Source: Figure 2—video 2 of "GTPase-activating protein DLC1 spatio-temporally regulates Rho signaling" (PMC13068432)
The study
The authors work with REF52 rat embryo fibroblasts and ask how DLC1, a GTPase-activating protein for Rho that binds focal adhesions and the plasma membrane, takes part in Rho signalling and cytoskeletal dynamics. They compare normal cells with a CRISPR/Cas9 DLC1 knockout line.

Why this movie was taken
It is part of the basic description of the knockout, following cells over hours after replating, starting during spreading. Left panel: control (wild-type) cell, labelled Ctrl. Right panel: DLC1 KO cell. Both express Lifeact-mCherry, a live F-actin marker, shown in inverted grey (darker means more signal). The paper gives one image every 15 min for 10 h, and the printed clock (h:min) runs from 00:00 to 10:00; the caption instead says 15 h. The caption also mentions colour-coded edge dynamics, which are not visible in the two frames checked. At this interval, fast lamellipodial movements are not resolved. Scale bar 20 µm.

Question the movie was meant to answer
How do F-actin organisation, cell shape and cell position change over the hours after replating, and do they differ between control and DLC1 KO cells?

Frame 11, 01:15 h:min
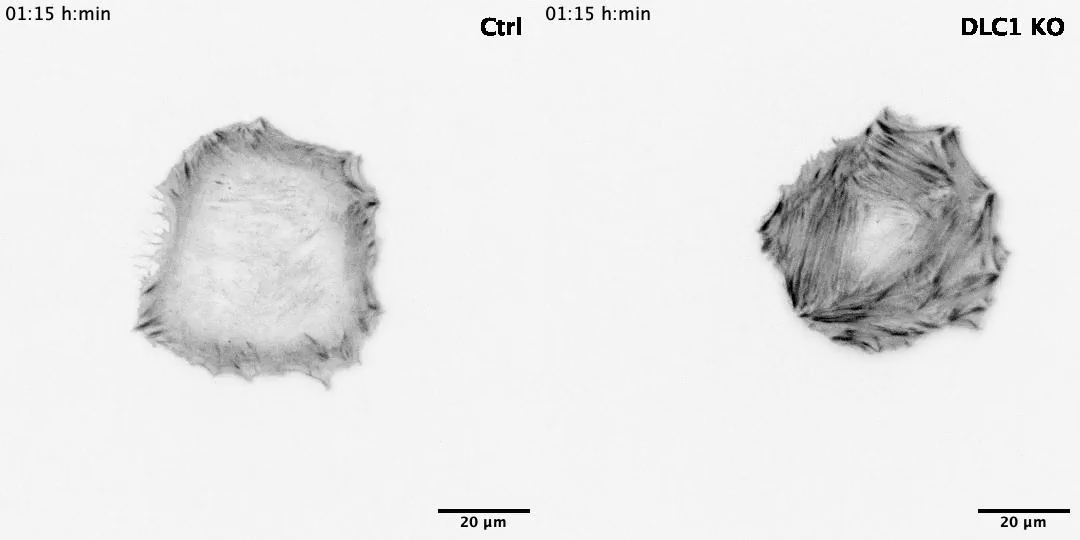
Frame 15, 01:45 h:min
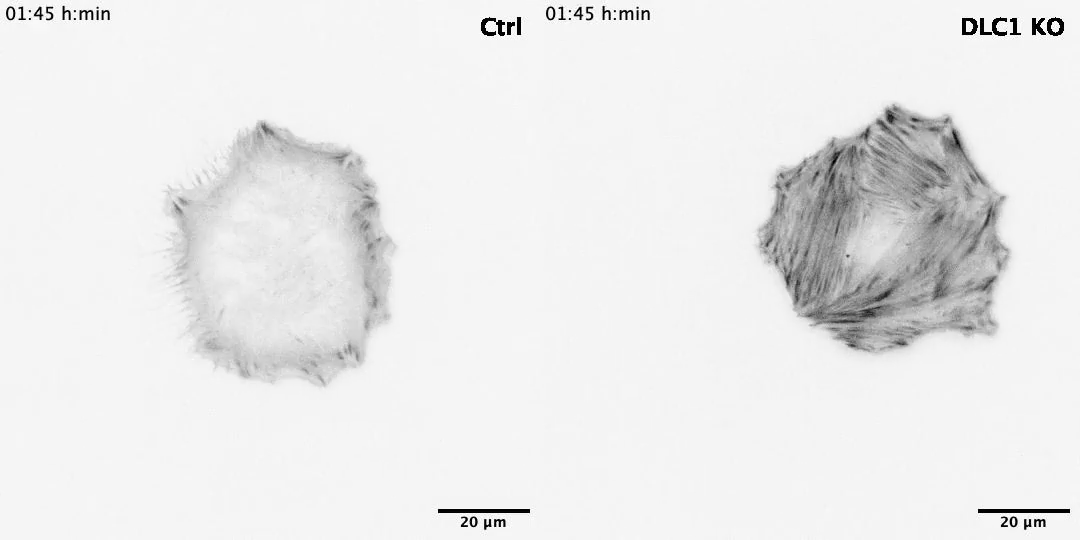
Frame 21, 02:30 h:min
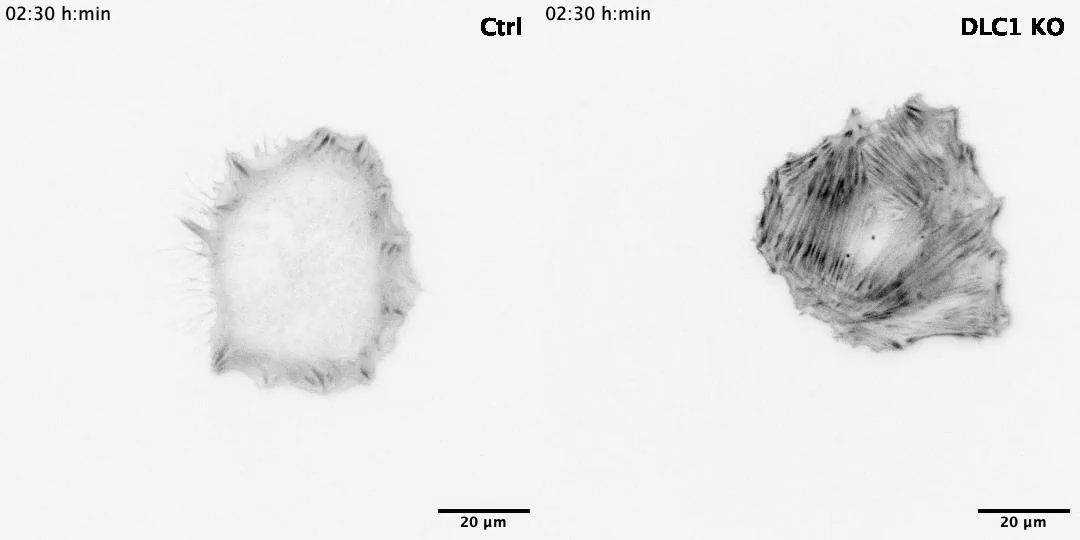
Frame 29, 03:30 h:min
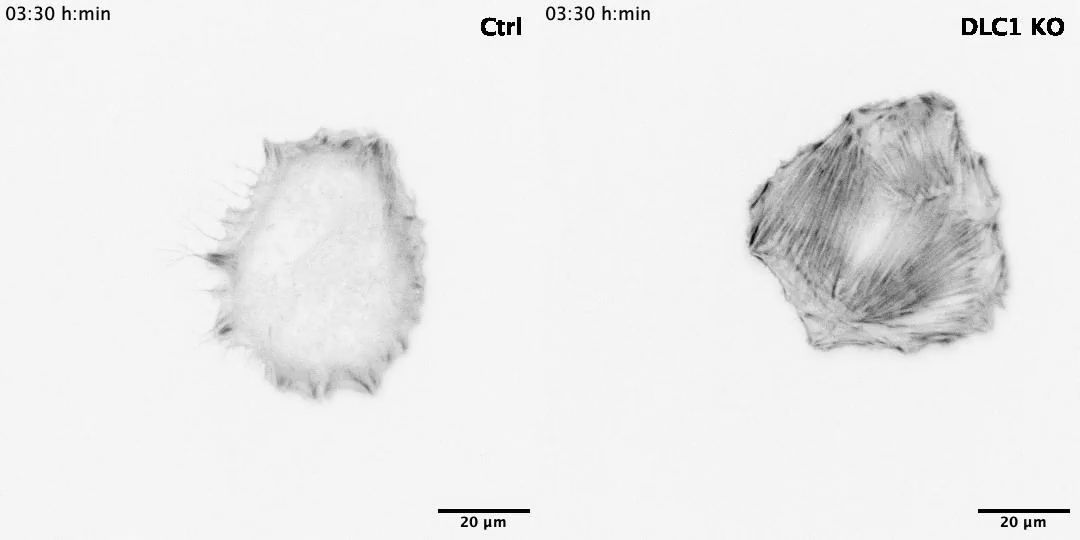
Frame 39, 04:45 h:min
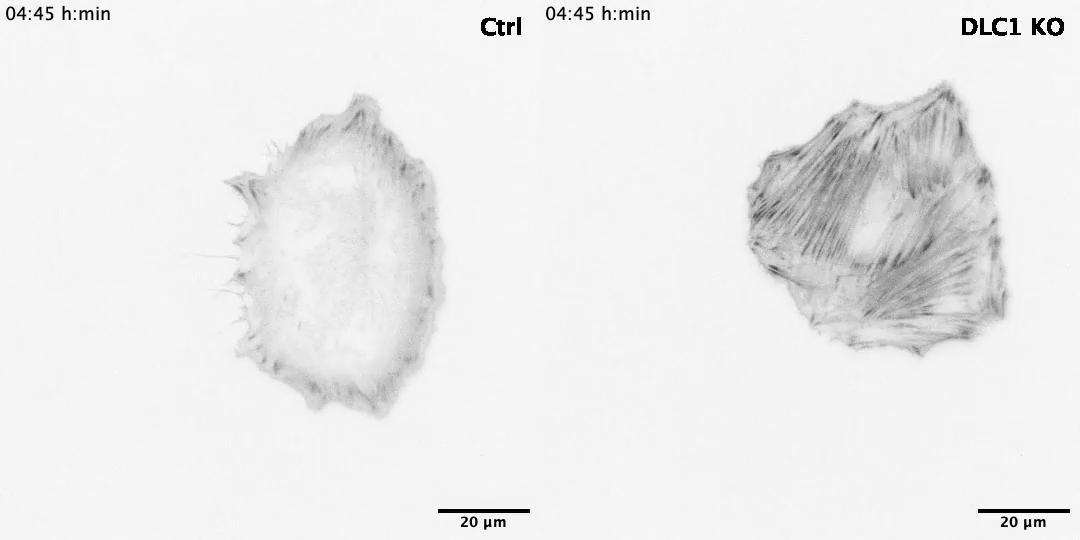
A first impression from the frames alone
Three knockout stress-fibre arrays all turn in the same (clockwise) sense over hours while the cell body stays in place. Seen in frames: the left array goes from nearly vertical (00:45-01:45) to a clear diagonal (04:45-06:15) and shallower still by 07:15. The upper array goes from one diagonal (01:15-03:00), through vertical (04:00-05:00), to the opposite diagonal (after about 06:00), although its later fibres may be replacements. The lower fan goes from a steep diagonal (about 02:15) to nearly horizontal (07:00-08:45). The notes describe each realignment separately but not the shared sense. Alignment to the single axis between the two stretched corners could explain the left array, but the lower fan turns away from that axis. Established knowledge: fibroblasts confined to circular islands can develop chiral actin swirling that depends on formins, which can act downstream of Rho. Inference: excess or poorly confined Rho-formin activity might sustain a slow chiral drift in an unconfined cell. Confounds are one cell, replacement of fibres rather than rotation, convergence on a holding corner, and unknown image mirroring. Orientations were judged by eye.

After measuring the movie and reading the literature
Knockout cell's actin bundles gradually become parallel
In one DLC1 knockout cell, three fields of actin bundles shift clockwise over hours as a ring-like layout becomes parallel, with no sign of a whole-cell swirl; whether single bundles turn or are replaced is unsettled.

Tests missing first: no second knockout cell was filmed for hours, image handedness is unknown, no formin was perturbed, and at 15 min per image single bundles cannot be followed with certainty. All that follows concerns one knockout cell.

The first reader saw three bundle fields turn clockwise and suggested a chiral drift fed by Rho and formins. The orientation change is real. Between 1.25 and 8.75 h the left field goes from 68 to 36 degrees, the lower from 43 to 15, the upper through nearly 100 degrees, and the right edge follows; the bottom rim turns the other way, so 4 of 5 regions are clockwise. Over the cell, 28 of 30 steps are net clockwise and 84% of measurable pixels end clockwise. The control cell drifts weakly the other way, but has few bundles.

The fields do not rotate as blocks. Following the image texture gives +4 to +7 degrees of material rotation while orientation turns by -26 to -81, and block rotations added to real pairs were recovered at over 90%. Patch matching agrees for upper and lower fields, though the right patch turned -1.3 degrees per step, and motion around the centre had no common sense. A third method, matching single segments, gave no clear turn in left and lower fields but -1.4 to -2.9 degrees per step in the upper one. Deliberately mismatched segments give similar values, so this may be mispairing, but it stops me from claiming that bundles never turn. Replacement and pivoting of single bundles both remain possible.

The simplest reading is the familiar passage from ring-like to parallel bundles. Order rises from 0.08 to 0.81 around a direction near 28 degrees, and after 3.75 h fibres on both sides approach it. Against this, before 3.75 h many fibres moved away from that direction, the upper field took the slightly longer route, and the axis was chosen afterwards. The upper field started nearly perpendicular to its end direction, so its choice of side is weak evidence for handedness.

Both 10-min knockout recordings show a small net clockwise value, but one reverses in its second half and one of two controls is clockwise too.

The paper shows this cell in Figure 2C without discussing bundle direction; its motility and RhoA figures do not address it. The nearest paper, PMC6432717, describes ring to parallel through a one-handed swirl in confined fibroblasts. What is left as new is small: one unconfined knockout cell reaching parallel bundles with no swirl detected.

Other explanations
1. Chiral swirl driven by Rho-formin activity: about 7%. For: shared clockwise sense in 4 of 5 regions for hours. Against: no common tangential motion, no block rotation, 1 of 5 regions opposite, no formin data, image handedness unknown.
2. Handed change without swirl (new bundles set clockwise, or single bundles pivoting clockwise): about 12%. For: the upper field's long route, early pixels leaving the final axis, upper segments at -1.4 to -2.9 deg per step, gained-minus-lost -3.3 deg (s.e. 1.6) there. Against: one cell, mismatched pairs give similar values, late counter-clockwise return of fibres on the other side.
3. Rigid rotation of arrays or cell: about 3%. Against: added block rotation is recovered, base +0.05 to +0.40 deg per step. For: right patch -1.3 deg per step.
4. Fixed regions sampling a drifting pattern: about 5%. Against: following the flow leaves -23, -80, -21 deg.
5. Imaging artefact: under 3%. Duplicates removed; angles do not depend on brightness.

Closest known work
Nearest: PMC6432717 (opened). Fibroblasts on circular islands go circular, radial, chiral swirl, parallel. Same: ring-like to parallel over hours. Different: confined cells, swirl with nuclear rotation. Left as new: only that one unconfined DLC1 KO cell goes from ring-like to parallel with no swirl detected.
PMC9922260 (opened): radial fibres tilt right, anti-clockwise swirl, mDia1-dependent, then linear. A rightward tilt is itself a clockwise angle change (inference), so the sense alone does not set this cell apart from normal fibroblasts. Different: these fibres start roughly tangential; DLC1 not found in the passages read.
PMC4714978 (opened): arcs fuse into aligned ventral stress fibres while untensed fibres are disassembled. Same: alignment by selective assembly and loss. Different: migrating human cells, no DLC1.
PMC6050267 (opened): keratocyte stress fibres roll as a wheel; a different rotation.

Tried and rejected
Pure replacement as a shown fact: withdrawn, since segment matching disagrees with flow in the upper field and flow was only validated for block rotation, so pivoting of separate segments could escape it. Alignment to the current cell long axis: aspect ratio only 1.01-1.07 and the axis jumps. Coherent swirl: no common tangential sense. Short movies as replication: intervals touch or nearly touch zero and halves disagree. Overlay at 30 min cannot follow single fibres. A check returned nothing and was repeated as 33; a check stopped on an error and was repeated as 44.

